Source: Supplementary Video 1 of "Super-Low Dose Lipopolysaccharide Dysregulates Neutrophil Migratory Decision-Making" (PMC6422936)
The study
The authors use a microfluidic competitive chemotaxis chip to ask how overnight pre-treatment with different doses of lipopolysaccharide (LPS) affects the migration of dHL-60 cells, a human promyelocytic leukaemia line differentiated with DMSO into neutrophil-like cells.

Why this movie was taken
It is the unstimulated (no LPS) condition. Cells start in the central loading channel, between a reservoir of fMLP (10 nM, left; model end-target signal) and one of LTB4 (100 nM, right; model intermediary inflammatory signal). Straight 10 × 10 µm migration channels, joined by ladder-like maze rungs, link the centre to both reservoirs. Blue: Hoechst-stained cells. Green and red: fluorescent dextrans added to visualise the fMLP and LTB4 gradients, respectively. Grey: bright-field. 10x time-lapse, one image every 2.5 min for 5 h; printed clock in hours:minutes. Scale bar 500 µm.

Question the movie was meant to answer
When unstimulated cells face both gradients at once, where do they go, in what numbers and by what paths?

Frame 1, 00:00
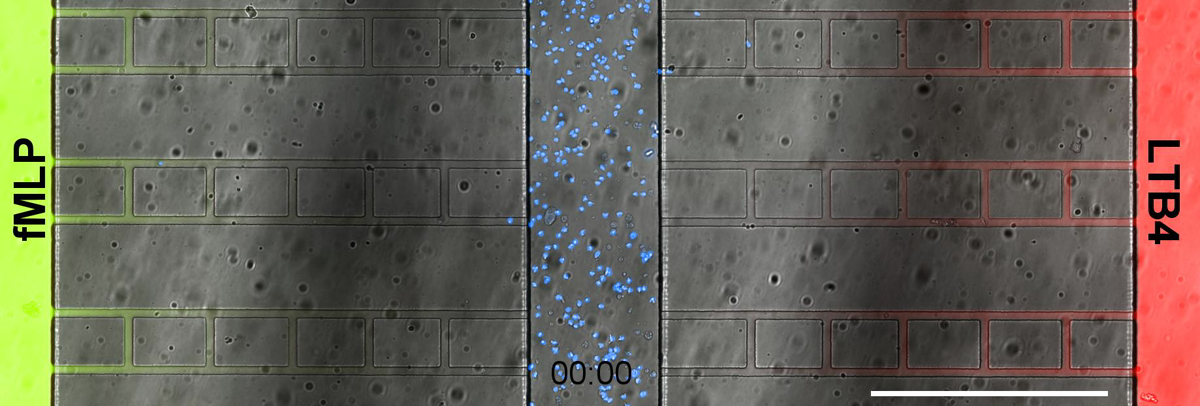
The dHL-60 cells stand in for neutrophils, which must choose between competing attractants as they move through tissue. In neutrophils, fMLP, a bacterial-type formyl peptide, acts through FPR1, and LTB4, a lipid relay signal released by activated leukocytes, acts through BLT1. Both receptors couple to Gi and bias actin assembly toward the side with more ligand, while myosin retracts the rear. In other neutrophil assays, cells facing opposed fMLP and LTB4 gradients climb fMLP, and end-target signalling through p38 MAPK is thought to suppress PI3K-dependent intermediary signalling (PMC3897492). Here, cells without LPS priming face both cues across roughly 1 mm of confining channel on each side, and the rungs offer detours that test how directly they travel.

At time zero the choice has barely begun. Hoechst-stained nuclei crowd the central channel, slightly sparser beside the LTB4 wall. A few cells already occupy channel mouths on both sides, one or two lie within the LTB4-side maze, and a small, faint Hoechst-stained body sits deep in the fMLP-side maze; loading flow or early migration could have put them there. The tracer dextrans are strongest near their reservoirs and fade toward the centre, so opposing gradients are in place. The dextrans only approximate the attractants, which are probably smaller and faster-diffusing, so cells may sense ligand where no tracer shows.

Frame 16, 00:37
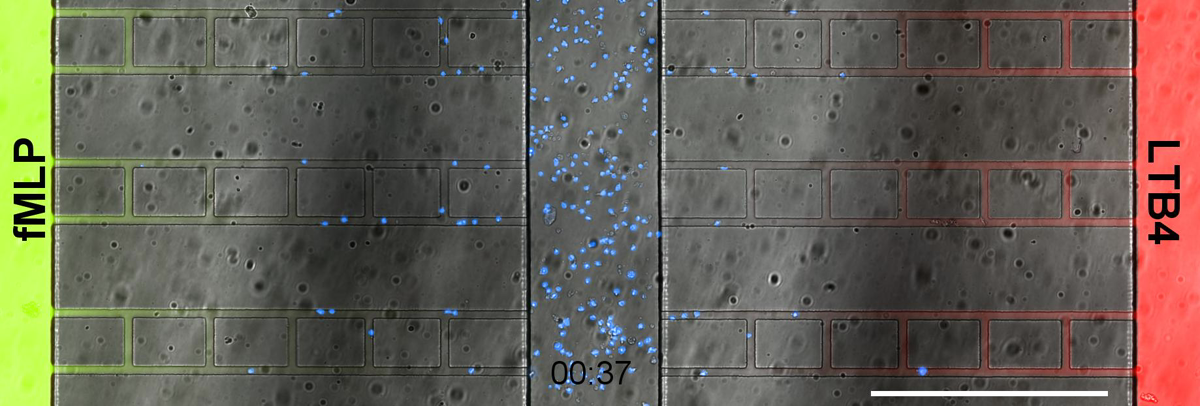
The unprimed cells have begun migrating both ways, with an early tilt toward fMLP: roughly 25 nuclei now lie in the fMLP-side maze against about 15 on the LTB4 side. Entry on the fMLP side led from the first minutes. Cells on both sides keep advancing outward, and the fMLP-side leader covers about half a millimetre in half an hour, around 15–20 µm/min. That persistence favours chemotaxis over random wandering, probably with Gi-driven actin polymerisation held at the up-gradient front. These cells advance where little tracer shows, consistent with the untagged ligand reaching farther.

Most cells keep to the straight channels, often in single file, with only a few in rungs. The leading LTB4-side cell appears to take a detour, crossing between parallel channels while still gaining ground. Neither reservoir has been reached. The central channel remains crowded, perhaps because of limited entry, balanced cues or unresponsive cells; these frames cannot separate those.

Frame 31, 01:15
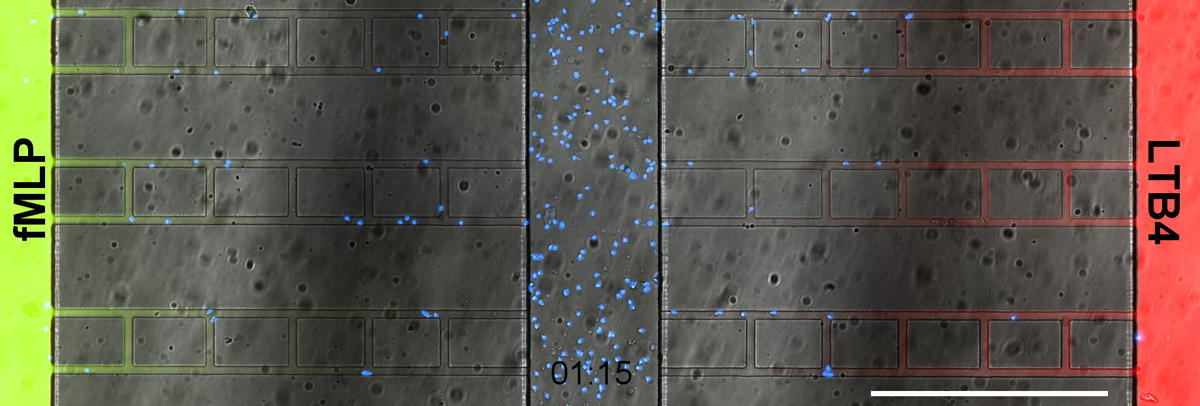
The unprimed cells now complete the journey to both sources, and fMLP pulls ahead even though the mazes look almost equally full, with roughly 28 nuclei on the fMLP side and 25 on the LTB4 side. About 13 fMLP-side cells are past halfway, against two facing LTB4. First arrivals nearly coincide: the leading LTB4-side cell, or small clump, turns through a rung into the parallel channel and enters its reservoir by about 01:00, and a first cell reaches fMLP at the same time. By 01:15 about five nuclei lie in the fMLP reservoir and still one in the other, after leaders crossed the maze at about 20–25 µm/min.

Direction is held less firmly toward LTB4: about a quarter of the clear movements there run back toward the centre, against roughly one in eight on the fMLP side. That probably reflects a weaker polarity cue, or the pull of fMLP behind them.

Speed also varies: one file of cells in an fMLP channel advances far more slowly than the leaders, and around 01:10 a newcomer overtakes one of its slow members, so confinement does not force cells to queue. Many cells remain in the centre.

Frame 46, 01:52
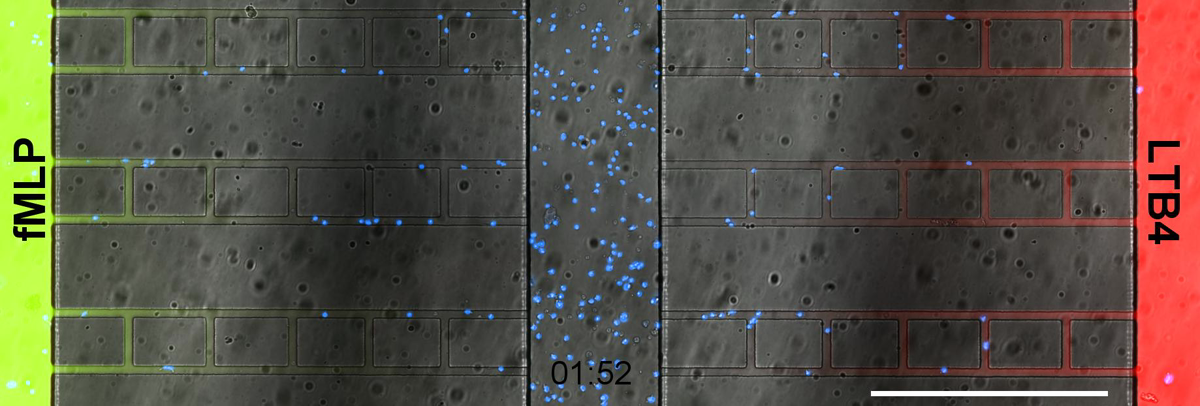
The unprimed cells now fill the two mazes almost evenly, roughly 30 nuclei in each, but the even count hides a strong difference in completion. By now about 16 cells have entered the last 100 µm before fMLP, against two before LTB4, and about ten nuclei lie in the fMLP reservoir against two. The fMLP maze therefore empties as it fills, while most LTB4-side cells stay in the inner half.

Speed and path depend strongly on the individual cell. One LTB4-side cell runs down a straight channel at about 25 µm/min and enters the reservoir by 01:52, while one fMLP-side cell reaches about 28 µm/min. Over a third of clear LTB4-side movements now head back toward the centre, and several cells shuttle around the first rungs. Rungs run across the gradient, so a cell turning into one probably loses directional difference along its length. The slow fMLP-side file has gained only about 75 µm and lengthened; since cells can overtake there, slow individuals, rather than a blocked lane, probably set its pace.

Nuclei in the central channel keep changing places around fixed debris, so many waiting cells are probably motile rather than inert, though slow flow could contribute.

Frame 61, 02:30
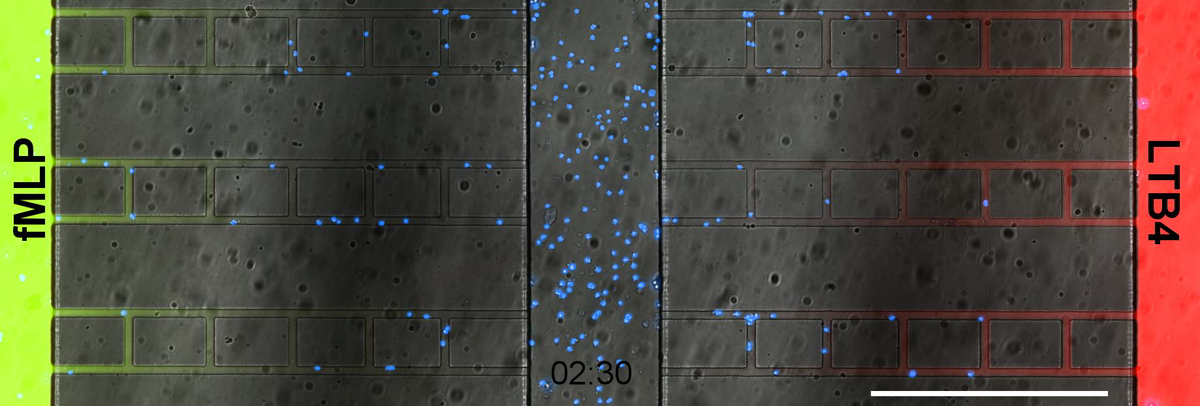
The unprimed cells keep feeding both mazes, with roughly 38 nuclei on the fMLP side and 34 on the LTB4 side, but fMLP still draws most completed journeys. About 11 fMLP-side cells lie past halfway against five facing LTB4. Fewer nuclei are visible in the fMLP reservoir (about seven) although cells still reach it, so arrivals must be wandering out of view and snapshot counts understate them.

Persistence differs sharply between neighbours. In one LTB4-side channel, the front cell covers about 350 µm at roughly 11 µm/min and reaches the reservoir by 02:25. Its follower advances until about 02:20, then retreats some 75 µm into a rung, perhaps having lost front–rear polarity. Across the LTB4 maze about 40% of clear movements now run backward, against about 15% toward fMLP, and several nuclei bunch and shuttle at the first junction of one ladder.

On the fMLP side, two cells pull away from the front of the slow file at roughly 10–15 µm/min, and at about 02:20 a follower overtakes its neighbour within the channel. Poor responsiveness of individual cells explains the laggards better than blockage. Mean speed has fallen to about 7 µm/min on both sides, roughly half the fMLP-side rate before 01:15.

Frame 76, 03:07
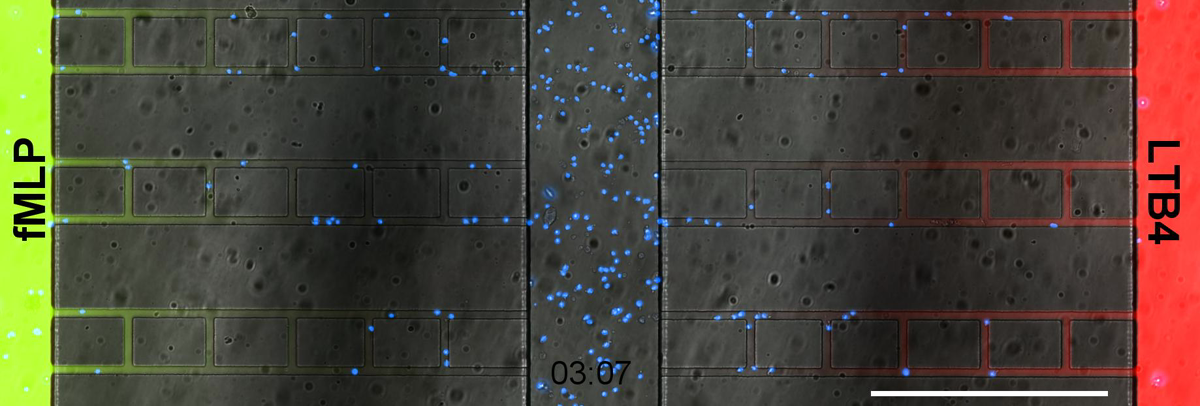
The unprimed cells still occupy both mazes, with roughly 40 nuclei in each, but they are slowing together: mean speed has dropped to about 5 µm/min on both sides. fMLP keeps its lead in arrivals, with about ten nuclei in its reservoir against about four for LTB4.

On the fMLP side, an earlier runner from the slow file nears the reservoir by 02:42 at about 8–12 µm/min, while the next one turns into a rung and stops there, so leaving the file does not ensure arrival. The remaining nuclei pack together, two abreast in places, as a follower catches up and stays. Because cells have already overtaken in this channel, adhesion between neighbours or failing motility is as likely as a plug.

An LTB4-side cell leaves a rung, backs up some 60 µm, then resumes toward LTB4 at about 8 µm/min, so a reversal need not end the response. A few others hold position where the tracer rises, perhaps through receptor desensitisation or adhesion.

In the centre, cells gather at one LTB4-side mouth and enter in succession, while the neighbouring mouth stays nearly empty. Entry therefore looks locally uneven, perhaps with leaders releasing LTB4 that draws followers.

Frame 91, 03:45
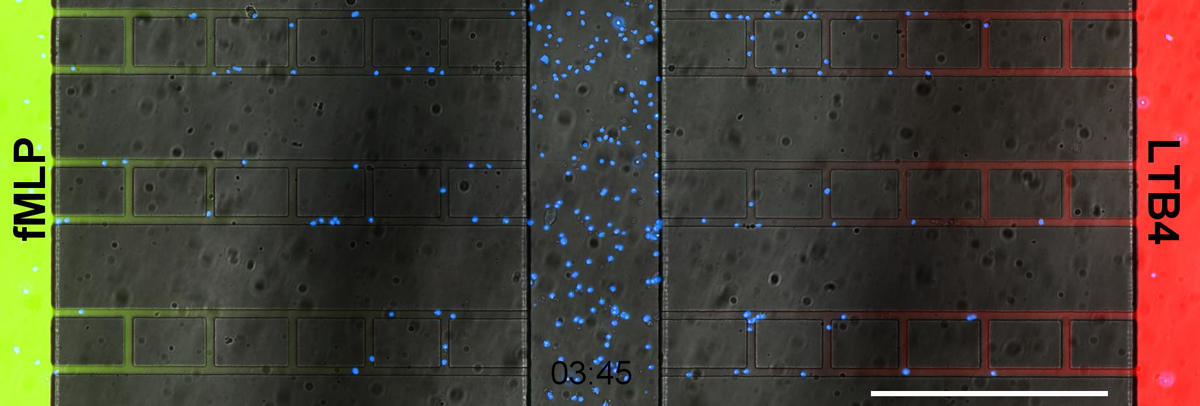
The unprimed cells are losing motility on both sides at once: mean speed in the mazes falls to about 3 µm/min, and only about a quarter of movements exceed that. Roughly 40 nuclei remain in each maze, so the crowd is increasingly made of cells that have stopped. Because both sides slow alike, a shared cause such as fatigue or phototoxicity is at least as likely as loss of one cue.

Some cells still respond. In the top LTB4-side channel, about ten nuclei trail through the first segments, and a cell further along pauses in a rung, resumes at about 12 µm/min and reaches the reservoir by 03:40. In the lower LTB4 ladder, a follower moving at about 17 µm/min catches a cell holding position and draws level with it by 03:45. The fMLP-side file again scarcely moves.

At the crowded LTB4-side mouth, three cells already inside advance, the foremost passing the first junction, but no newcomer joins them. A clump of nuclei sits across the opening throughout, so clumping or blockage now explains that crowd better than my suggested LTB4 relay. About ten nuclei are visible in the fMLP reservoir against five in the LTB4 reservoir.

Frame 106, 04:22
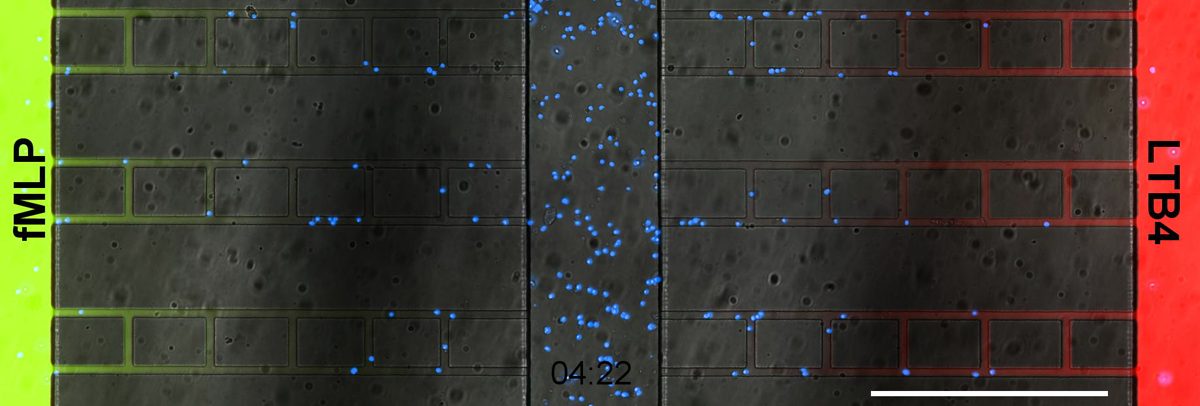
The unprimed cells now move little: mean maze speed is about 1.5 µm/min, with only about one movement in eight above 3 µm/min. The LTB4 maze holds slightly more nuclei, roughly 45 against 38, largely because many fMLP-side cells have already left for their reservoir and few LTB4-side cells have, so the margin is no switch in preference.

Stationary neighbours do not necessarily block. In the lower LTB4 ladder, the fast follower squeezes past the cell holding position and crosses a rung, then stops behind another cell. Nearer the centre, a newcomer slips past two nearly stationary nuclei around 03:57 and runs on. At the crowded LTB4-side mouth, the packed nuclei hold until about 04:10, push into the opening at 04:15, and by 04:22 three sit inside, bunched behind a cell that has not moved. Loosening of a sticky clump or removal of a plug would both fit.

Elsewhere direction fails. A touching pair leaves the first junction of an LTB4-side channel and moves about 95 µm back toward the centre at 2–3 µm/min, and another cell begins a similar retreat in the top ladder after 04:10. One fMLP-side cell still runs at roughly 15–20 µm/min toward its reservoir, while the slow file stays put.

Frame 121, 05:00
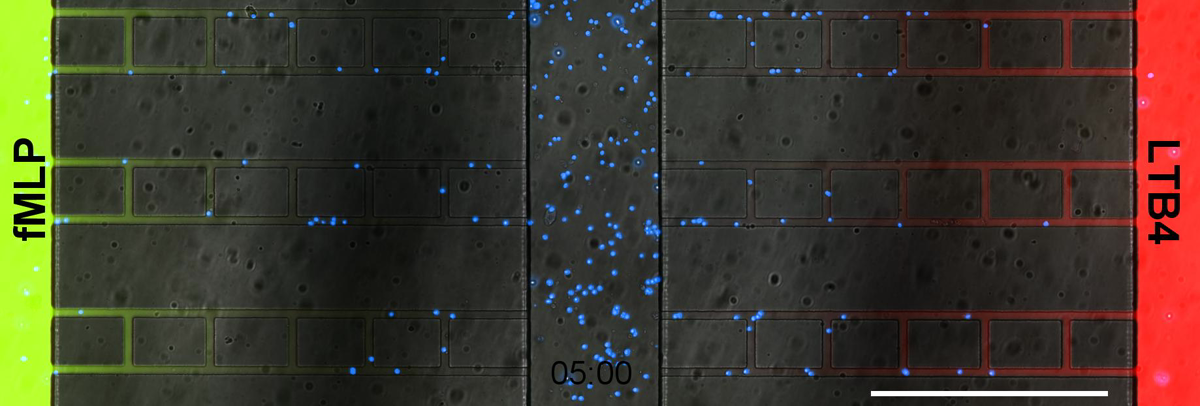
The unprimed cells finish five hours nearly at rest: mean maze speed is about 1 µm/min and only about one movement in twenty exceeds 3 µm/min. Roughly 45 nuclei remain in the LTB4 maze and 38 on the fMLP side. One newcomer enters the sparsely used LTB4-side mouth at about 04:37 but advances at only 3–4 µm/min. In the lowest fMLP channel, a cell gains roughly 90 µm at 2–3 µm/min.

The clearest change is continued retreat. The touching pair near the start of an LTB4-side channel moves another 65 µm back toward the centre, and a single cell in the top LTB4 ladder retreats about 90 µm, while neighbours hold position. These slow movements are strikingly steady, so passive drift of weakly attached cells is possible; opposite directions in different channels argue against one uniform flow, but not against local currents. Weakened polarity, desensitised BLT1 or a flattening gradient are also possible; the steady tracer cannot exclude the last.

The crowded LTB4-side mouth packs again, with no new entry, and the slow fMLP file stays stuck as a follower closes up behind it. Over the whole movie, both mazes took in similar numbers, but about 26 cells reached the last 100 µm before fMLP against about four before LTB4, so fMLP clearly won completed migration.

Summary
Unprimed dHL-60 cells, modelling neutrophils, probably read fMLP through FPR1 and LTB4 through BLT1, building actin at the up-gradient front and contracting the rear. They started crowded in the central channel at 00:00 and soon migrated both ways. fMLP led early, with about 28 maze nuclei against 16 at 00:37. First arrivals nearly coincided at about 01:00, but by 01:15 about 13 fMLP-side cells were past halfway against two facing LTB4. The fastest cells reached 25–28 µm/min. The mazes then looked evenly filled (about 30 each at 01:52, 40 each at 03:07, 38 against 45 at the end), because fMLP-side cells kept leaving for their reservoir while most LTB4-side cells paused, shuttled at rungs or turned back. Movement faded on both sides from about 13 and 9 µm/min around 01:00 to 5 by 03:00 and 1 by 05:00. Many cells never left the centre.

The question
Unstimulated cells enter both sides in similar numbers but complete the journey mainly toward fMLP: about 26 cells reached its last 100 µm against about four for LTB4. Most used straight channels; only about a tenth were in rungs at any time. On the fMLP side about 15% of clear movements ran backward between 01:15 and 02:30, against nearly 40% on the LTB4 side. The 01:15 and 02:30 frames show this split best; the late maze counts mislead, because they leave out cells that have arrived. This agrees with other opposed-gradient work in which neutrophils climb fMLP rather than LTB4 (PMC3897492). In a companion movie without attractant, LPS-primed cells entered both mazes but went back and forth and seldom passed three-quarters of the way, so the fMLP transit is unlikely to be random. Counts are approximate, this is one field, its condition was assigned by file number, and no single-gradient control exists.

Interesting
LTB4-side cells enter but rarely finish. LTB4 might steer them weakly, or fMLP reaching across the centre might suppress the LTB4 response and pull them back. The difference in completion is clear, its cause unknown. LTB4 alone, or blocking FPR1 in this setting, would separate these.

Cells slow on both sides from about 01:15 onward, long before the end. Receptor desensitisation, flattening ligand gradients, adhesion or Hoechst phototoxicity could explain this. Companion movies slow too, including the one without attractant, which favours a cause unrelated to the gradients. Reducing illumination, omitting the dye and refreshing medium would test it.

Stalled cells need not gate traffic. Cells overtake slow or stationary neighbours in both mazes (about 01:10, 02:20, 03:47 and 03:57), yet an fMLP-side file stays packed and a clump holds one LTB4-side mouth until about 04:15. Adhesion or lost motility could explain these better than simple plugging; membrane labelling would help. Late on, a touching pair and a single LTB4-side cell move steadily back toward the centre at 2–3 µm/min; flow beads and an actin reporter would distinguish repolarisation from passive drift.

